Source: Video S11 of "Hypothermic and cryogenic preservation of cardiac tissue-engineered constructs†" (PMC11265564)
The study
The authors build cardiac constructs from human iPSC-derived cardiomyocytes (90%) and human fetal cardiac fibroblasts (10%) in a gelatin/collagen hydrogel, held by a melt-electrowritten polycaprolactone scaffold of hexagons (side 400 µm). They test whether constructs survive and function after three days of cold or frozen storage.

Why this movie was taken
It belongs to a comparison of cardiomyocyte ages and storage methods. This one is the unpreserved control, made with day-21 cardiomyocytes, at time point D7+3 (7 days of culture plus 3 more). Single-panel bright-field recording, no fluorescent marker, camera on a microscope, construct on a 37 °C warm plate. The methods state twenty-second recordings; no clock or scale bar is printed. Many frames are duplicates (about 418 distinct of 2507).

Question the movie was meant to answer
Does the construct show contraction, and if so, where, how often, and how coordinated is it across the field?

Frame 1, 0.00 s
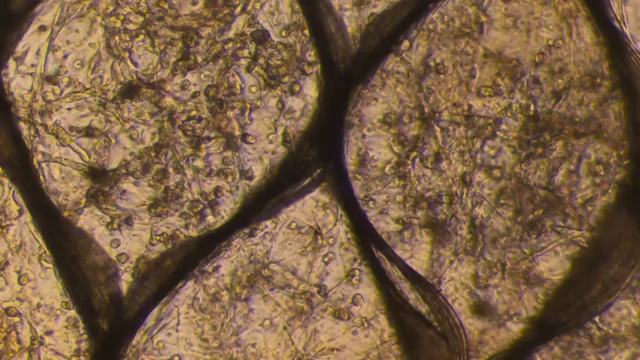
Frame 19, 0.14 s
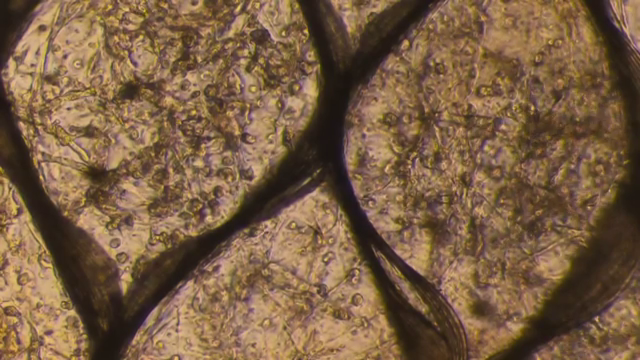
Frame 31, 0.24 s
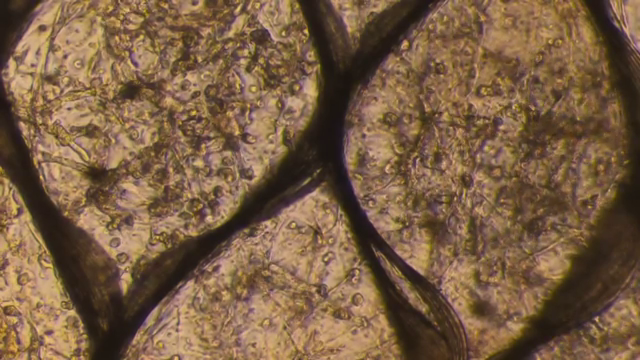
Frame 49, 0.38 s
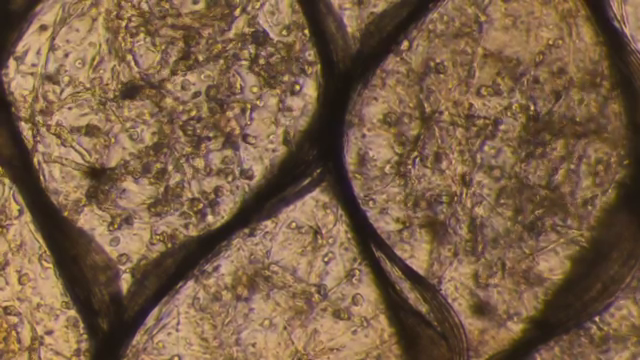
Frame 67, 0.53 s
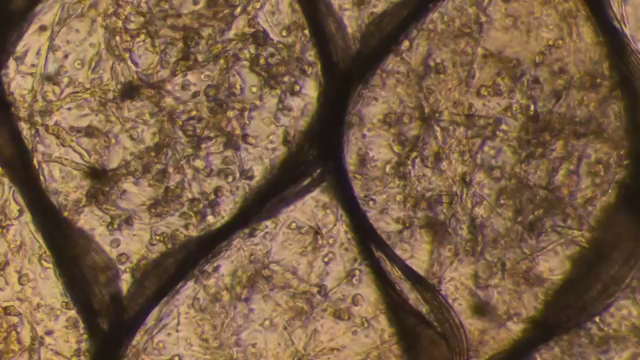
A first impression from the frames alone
A local band of heart cells holds a stable 2:1 response to its neighbours' beat for the whole recording. Seen: the kymograph shows 19 evenly spaced openings of the gap, about 1.08 s apart. The notes count 37 beats at 0.54 s in the adjacent cluster, with the band always about 0.09 s after every second one and no slip. Inference: a ratio this exact, with a fixed lag, means the band is driven by the network rather than beating alone. The skipped impulse would arrive as the band is just finishing its contraction, which fits 2:1 block by incomplete recovery. A slower local pacemaker locked 1:2 to the network would look the same. Block of this kind is usually provoked by fast pacing; here it is spontaneous, in an unpreserved control.

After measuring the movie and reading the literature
Heart-cell band beats on every second network beat
In one film of lab-grown human heart tissue whose cells mostly beat together at 1.86 beats per second, one small band contracted about 0.09 s after every second beat, 19 times out of 19, while most other slow patches in view kept unrelated rhythms.

What cannot be tested comes first: the film records motion only, so it cannot show why the band skips beats, and the result rests on one band in one movie.

Most of this unpreserved construct beats together: 37 contractions at 0.537 s in the left, right and lower compartments. A band in the left compartment near the strut junction contracts 19 times. Its interval is 1.0752 s against 1.0745 s for two network cycles, and 19 of 19 beats follow every second left-cluster beat by 90 ms, SD 9 ms, range 73-107 ms, without slip. Demodulation gives the same ratio, 0.4995. None of 18 skipped beats shows a separate response; an injected response of 20% of full size would have been seen, one of 10% would not. The first reader's observation is confirmed.

The stills hid that the band is one of about a dozen slow islands. Most, at 0.46 to 1.25 Hz, drift through all phases of the network. They are an internal control against a sampling artefact. They also make a chance match possible: in a simulation of 15 free islands, at least one matched as tightly in 0 to 5% of runs, depending on jitter. With the choice made after looking, I allow 10%. A free oscillator as regular as the band and exactly at half rate would also stay in phase in 39% of runs, and individual band intervals do not demonstrably follow the network's tiny fluctuations (r=0.19). Driving by the network is therefore likely (85-90%), not proven.

The mechanism is open. Block fits because the band is still finishing a long contraction when the skipped impulse arrives. Entrainment of a local pacemaker fits because automatic islands are common and one, R105, holds near two network cycles for 9 of 20 intervals and otherwise comes early. I put these at about 40% and 45%.

No exact 2:1 island appeared in five other movies, but only Video S12 allowed the precise test, and 0 of 6 slow islands there was locked.

The source paper gives beats per minute and general statements on synchrony; no island or ratio appears in its text, Figs 1, 2, 3 and 5, or supplement. Human tissue grafted in rabbit heart entrains at 2:1 to 4:1 with an 89 ms delay, and stimulated human spheroids lock N:M. What remains new is a spontaneous, unpaced example inside one construct. Voltage imaging with pacing above and below 1.86 Hz, or silencing the network, would separate the two mechanisms.

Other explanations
(1) Free pacemaker matching half the network rate by chance: about 10%; simulated 0-5% by jitter, raised for after-the-fact choice of island. (2) 2:1 block of a non-automatic band: about 40%; long contraction and fixed delay for it; the common automaticity of neighbours against. (3) 1:2-entrained local pacemaker: about 45%; R105 and neighbouring automatic islands for it; no sign of the band's own rate without the network. (4) Excitation on every beat with failed contraction (alternans): about 5%; 0 of 18 skipped beats show a separate response, sensitivity about 20%. (5) Passive pulling: under 2%; full-rate neighbours cannot give a half-rate event. (6) Sampling or duplicate frames: under 1%; non-integer ratios next door.

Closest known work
PMC12477673 (passages read) is the nearest: human engineered tissues grafted in rabbit heart entrain intermittently at host:graft ratios of 2:1 to 4:1, delay 89 +/- 50 ms, beat-to-beat delay change about 10 ms, attributed to field-effect coupling; some tissues follow 2:1 when paced at 2.9-3.3 Hz. Same: ratio, delay, drift in unentrained cases. Differs: graft in a host heart or imposed pacing, against an island inside one spontaneously beating construct at 1.86 Hz. PMC12900431 (passages read): periodically stimulated hiPSC-CM spheroids (own rate 0.33-1.26 Hz) show N:M locking; simple 2:1 locking appears in its patient model. Differs: imposed stimulus on spheroids. PMC5684290 (abstract only): coupled cells follow the more stable rhythm. Guevara, Glass and Shrier 1981: seen only as a citation. What is left as new: a spontaneous, unpaced example within one construct, seen by bright field in one band.

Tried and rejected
Narrow-band phase gave the band a 0.26-0.31 cycle drift; I attribute it to record-edge wrap, since beat times and sliding demodulation disagree with it. Comb-filtered count gave 18 band events, not 19; from their phase and the trace these are the opposite (relaxation) edge, and the filter removes even harmonics, so that call cannot test skipped beats. A second component of the lower band is a separate island at 0.84 Hz near (290,140). Feedback on the network: left intervals alternate by 1.2-2.6 ms (SE 1.1-1.3), none on the right; too small, uncorrected for multiple tests. Band against network interval fluctuations: r=0.19, so single-beat following is not shown; network jitter (3 ms) is below timing error. Two islands near 3:2 (0.668, 0.670) drift by 27 and 58 ms: not secure as locking. Onset mapping had scattered outliers and does not settle a direction of spread.

